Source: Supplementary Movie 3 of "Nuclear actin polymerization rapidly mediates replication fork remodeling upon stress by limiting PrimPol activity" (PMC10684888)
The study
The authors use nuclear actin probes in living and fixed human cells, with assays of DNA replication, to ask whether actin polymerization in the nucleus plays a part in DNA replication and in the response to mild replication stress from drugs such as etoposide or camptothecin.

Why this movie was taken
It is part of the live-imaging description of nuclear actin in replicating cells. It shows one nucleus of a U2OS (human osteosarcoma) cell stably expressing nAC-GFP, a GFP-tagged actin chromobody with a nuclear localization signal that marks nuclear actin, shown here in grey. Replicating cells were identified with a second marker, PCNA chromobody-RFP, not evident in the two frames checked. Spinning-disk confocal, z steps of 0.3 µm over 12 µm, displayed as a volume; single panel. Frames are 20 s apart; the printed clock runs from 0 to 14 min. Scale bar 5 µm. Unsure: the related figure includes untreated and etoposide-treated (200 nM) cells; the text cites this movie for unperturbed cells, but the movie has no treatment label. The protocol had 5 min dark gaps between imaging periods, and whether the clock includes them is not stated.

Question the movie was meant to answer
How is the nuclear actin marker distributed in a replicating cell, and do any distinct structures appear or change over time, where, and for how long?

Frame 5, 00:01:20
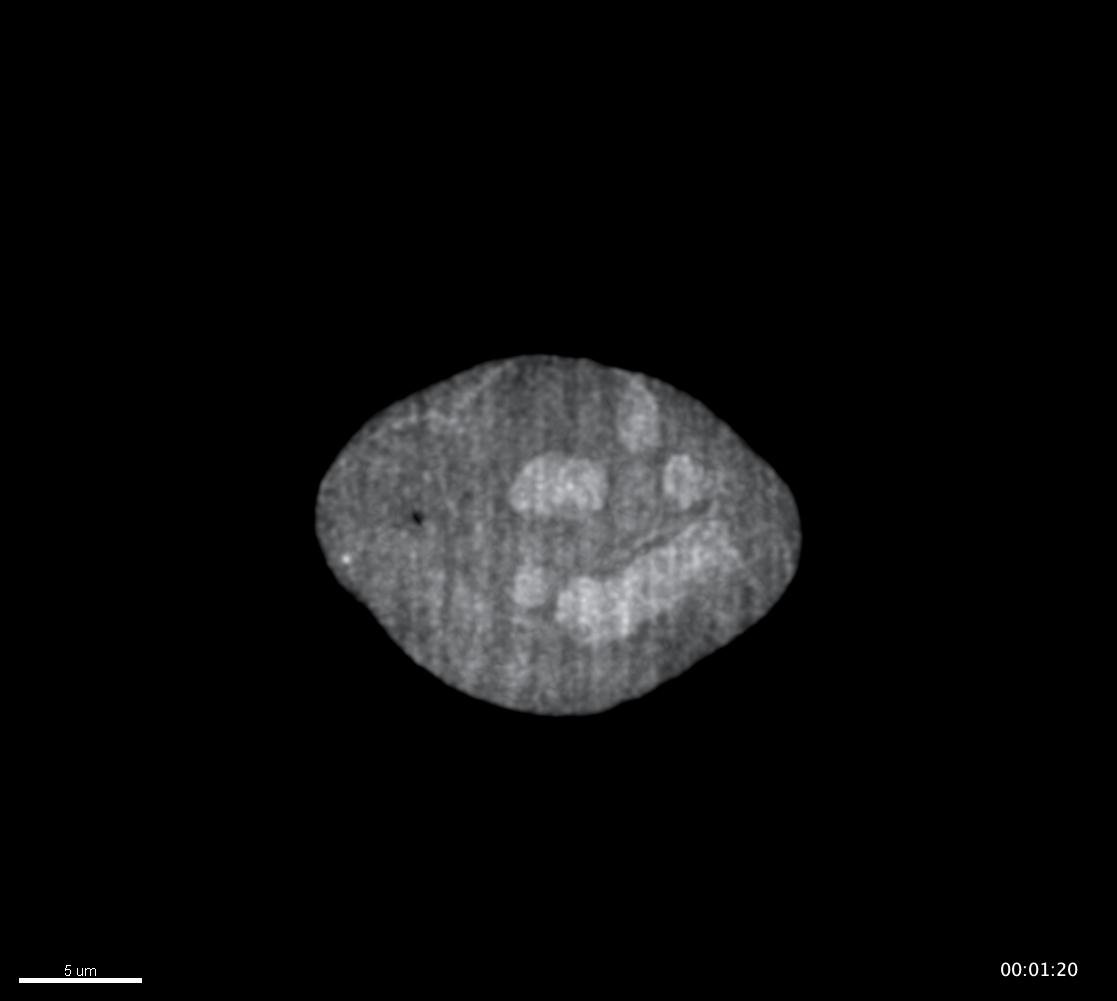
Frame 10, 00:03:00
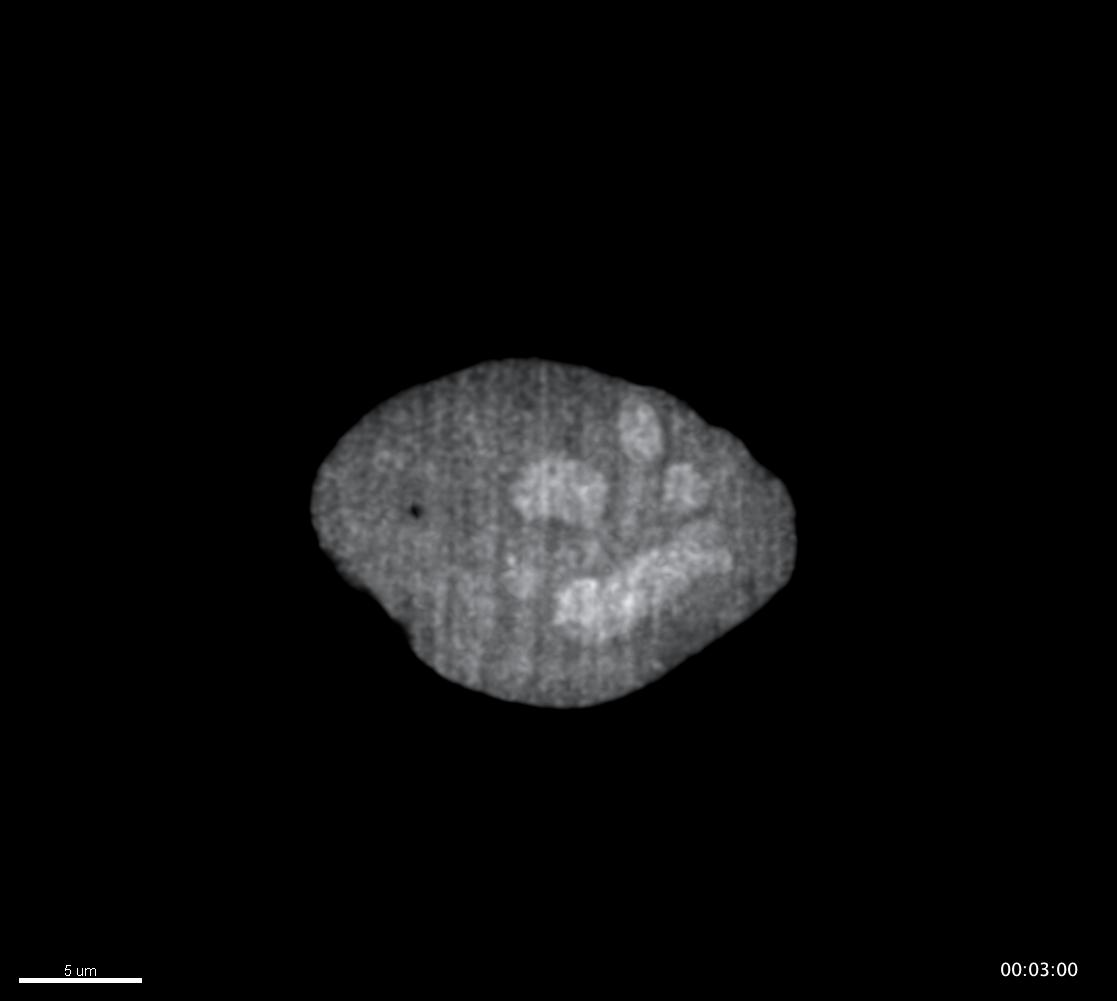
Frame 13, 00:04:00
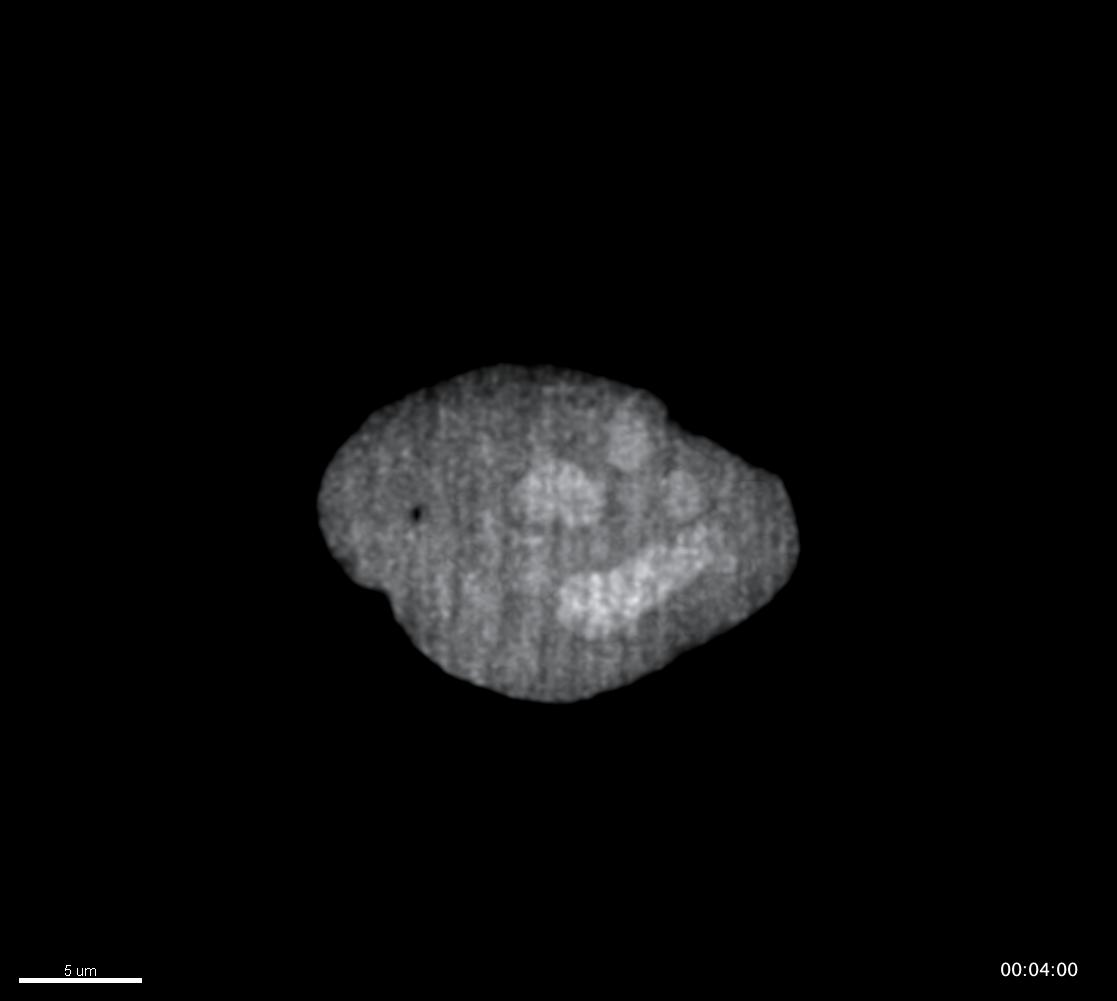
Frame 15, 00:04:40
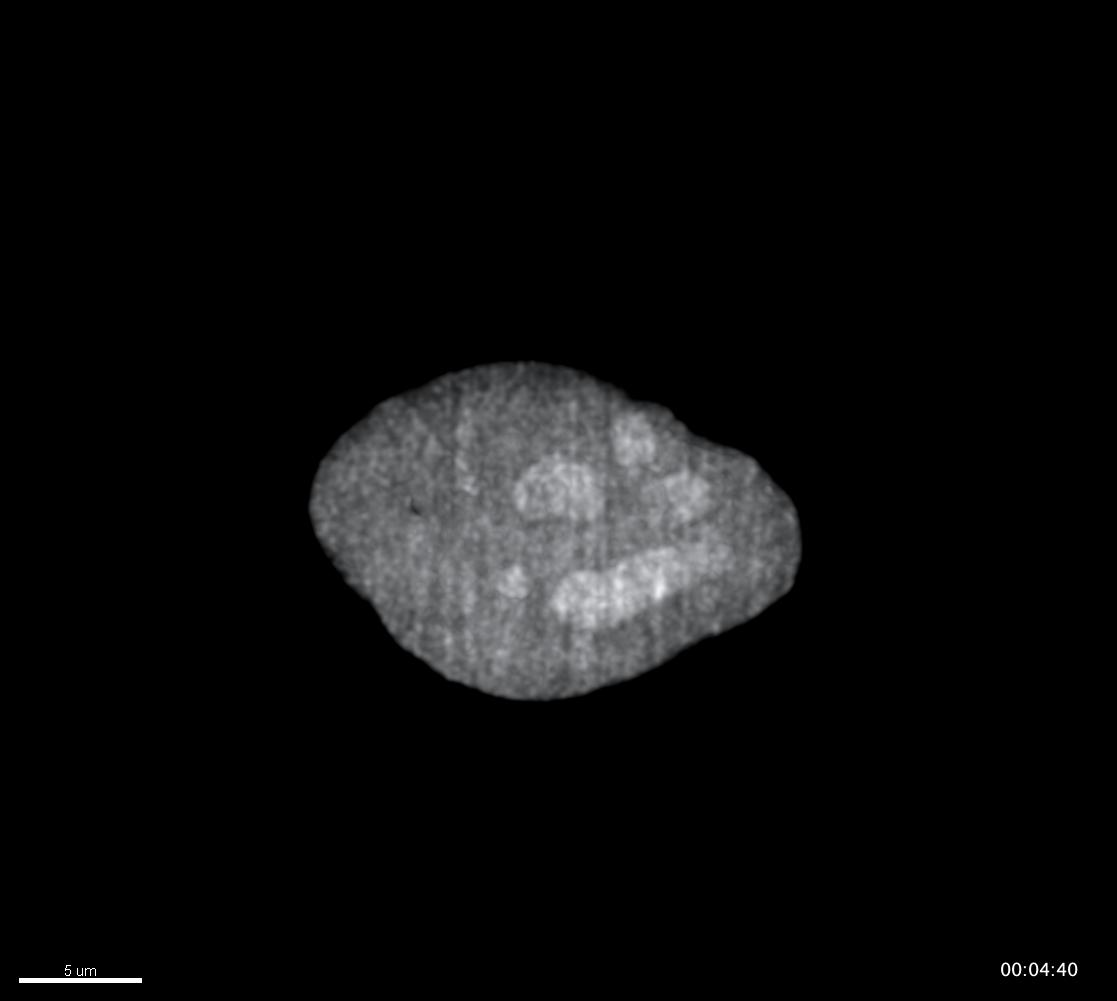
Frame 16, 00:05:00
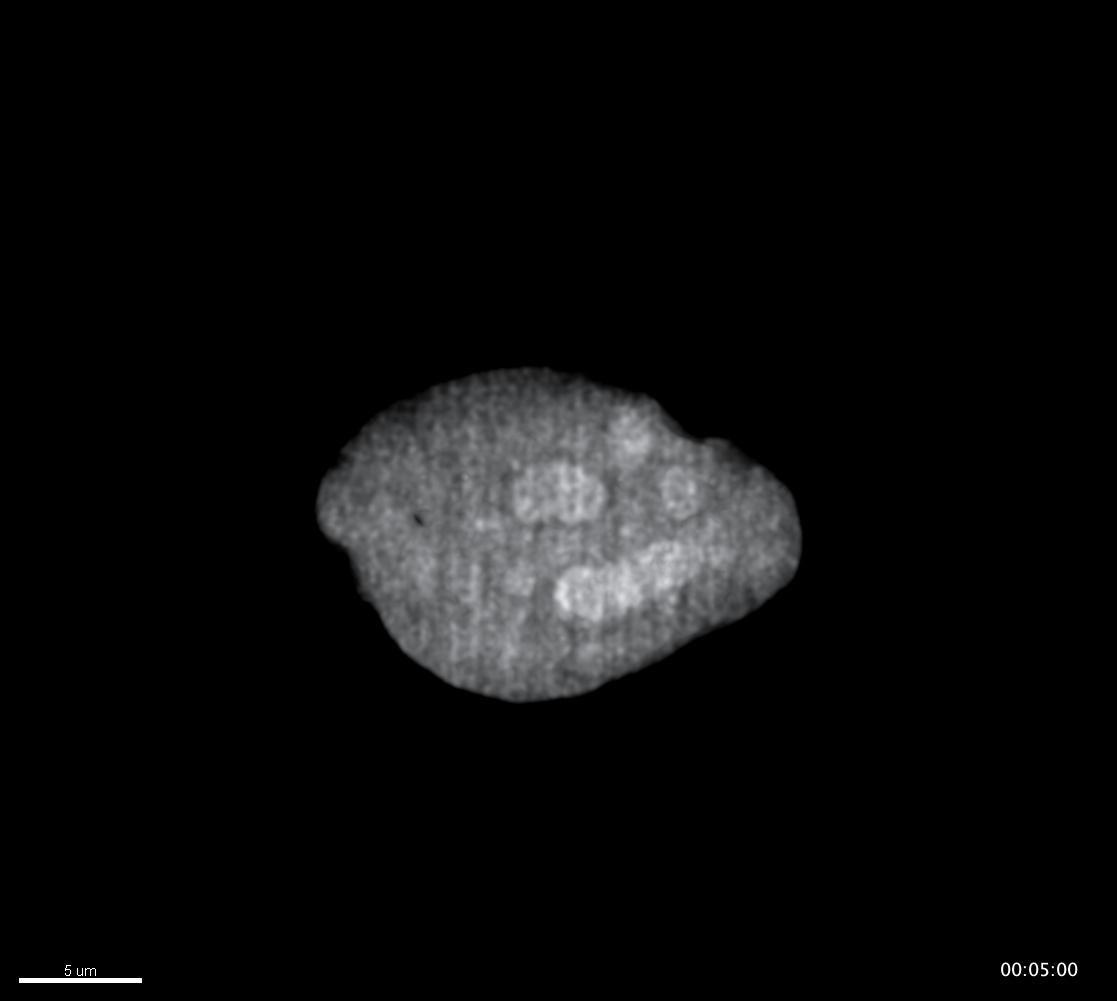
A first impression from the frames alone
Filaments repeatedly meet the dark spot, which may be an envelope invagination that anchors or guides actin. Seen: the long thread at 01:00 begins close to the spot, a thread passes it at 08:40, a bright arc hugs its edge at 09:00, and a line runs from a bright pole point to it at 10:40. The spot keeps its place from 00:00 to 14:00 and outlasts every thread. Established: nuclear envelope invaginations can carry lamina, pores and cytoplasm into the nucleus, and emerin can interact with actin. Inference: the spot could be a transverse channel whose membrane nucleates or holds filaments. The alternatives are chance crossings and a rendering void whose edge looks bright.

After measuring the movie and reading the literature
One actin thread skirts a persistent nuclear hole
A small dark hole lasts through all 43 frames in one cancer-cell nucleus, and in two neighbouring frames an actin thread runs along its rim, but threads do not come to the hole more often than to other places tested in that nucleus.

The claim that threads repeatedly meet the dark spot does not hold: contact is visible in two of the four named frames, and those are neighbours, so it is one event in one nucleus. The test that anchoring most needs, z slices with a membrane label, cannot be run on a rendered movie. The test that can be run came out against it.

The hole itself is real. It is the darkest point inside the nucleus in all 43 frames, about half a micrometre wide and often close to black. It keeps 96-109 px from the near edge and follows the nuclear outline, but drifts by up to about 1.7 um against a nucleolus. A narrow envelope channel or pit fits, since vertical channels are known in cultured cells. A surface pit of the rendering or another probe-free body also fits.

At 01:00 the long thread stops about 1.1 um short. At 10:40 the line fades before the hole. At 08:40 a thread runs along the lower rim, and at 09:00 a short bright line hugs the lower right rim. A constant halo does not explain it, because the average rim has no overshoot.

I scored line strength around the hole and around 170 points moving with it. Frames 27 and 28 beat every control, so the score can see a contact. Over the movie the hole was ordinary: two frames above the 95th percentile, equalled or beaten by 60% of controls, and by 61-68% of 41 well-spaced controls. Only the consecutive-pair score is uncommon: equalled by 2.9% of the 170, by none of 41, and by 10% of 41 when vertical lines are included. I chose that measure after seeing the pair.

Supplementary Fig. 1e is this cell, with etoposide added after the first frame. The hole is already in that frame, so the drug did not make it. Jumps near frames 15-16 and 28-29 and the three imaging intervals in Methods suggest that the clock leaves out the dark gaps; this is inferred.

None of the two other movies shows a comparable hole with a thread at its rim, but they are other conditions. The paper shows the hole without comment in what I read, and Figs. 1-2 show fixed cells without it. Inner-membrane proteins that support nuclear actin are known. What is seen is a void and one passing thread; channel, membrane, anchoring and guidance are untested. I rate it low.

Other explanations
Contact: 1. Channel anchors or guides actin, about 13%. For: frames 27-28; emerin and SUN2/INF2 can support actin at the inner membrane. Against: no enrichment; frames 4, 33, 34 show no contact; mechanism untested.
2. Thread bends round an obstacle without anchoring, about 10%. Same evidence; not separable here.
3. False arc from a rendering halo, about 2%. Against: flat mean rim profile, arc on one side only.
Spot: 4. Not envelope but another probe-free body, or a pit of the Imaris surface, about 35%. Depth is lost, and the drift against the nucleolus fits a surface feature or mobile body.
5. Camera or optical blemish, under 1%: it shifts over 36 x 32 px while keeping its distance to the nuclear edge.
6. Drug-induced tubule: against, since the spot is in the pre-drug frame.

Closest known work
Nearest opened: PMC9243388 (review, passages read): vertical tubular envelope invaginations, some crossing the nucleus; horizontal ones hold cytoplasmic actin, vertical ones lacked it. Same possible void; left as new would be intranuclear actin on the nucleoplasmic side of such a tube, which is not shown here.
PMC10684888 (source, passages, Supp. Fig. 1, Figs. 1-2): same cell and threads; spot not mentioned in what I read.
PMC11549082 (passages): calcium-triggered nuclear actin needs SUN2/INF2; cites actin appearing to emanate from the inner membrane. Different stimulus and cell.
PMC509406 (passages): emerin caps pointed ends; biochemistry.
PMC11325199 (passages): same cell system with ETP, long threads and fork movement; cites actin helping repair tubules of the envelope.
Abstract only: PMC6872576, PMC9377710.

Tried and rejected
My first draft said the spot moves with the nucleus; measured, it follows the near edge and outline but not a nucleolus, so that is corrected. Controls share the spot's motion and are therefore only approximately fixed in the nucleus; the 170 also overlap, hence the 41 spaced ones. Near-vertical lines were left out because of stripes, then put back as a check. A wrong crop and an insensitive thread finder (no objects near the spot) were not used as evidence. Stripe period not resolved. Contact in the other movies was judged by eye.

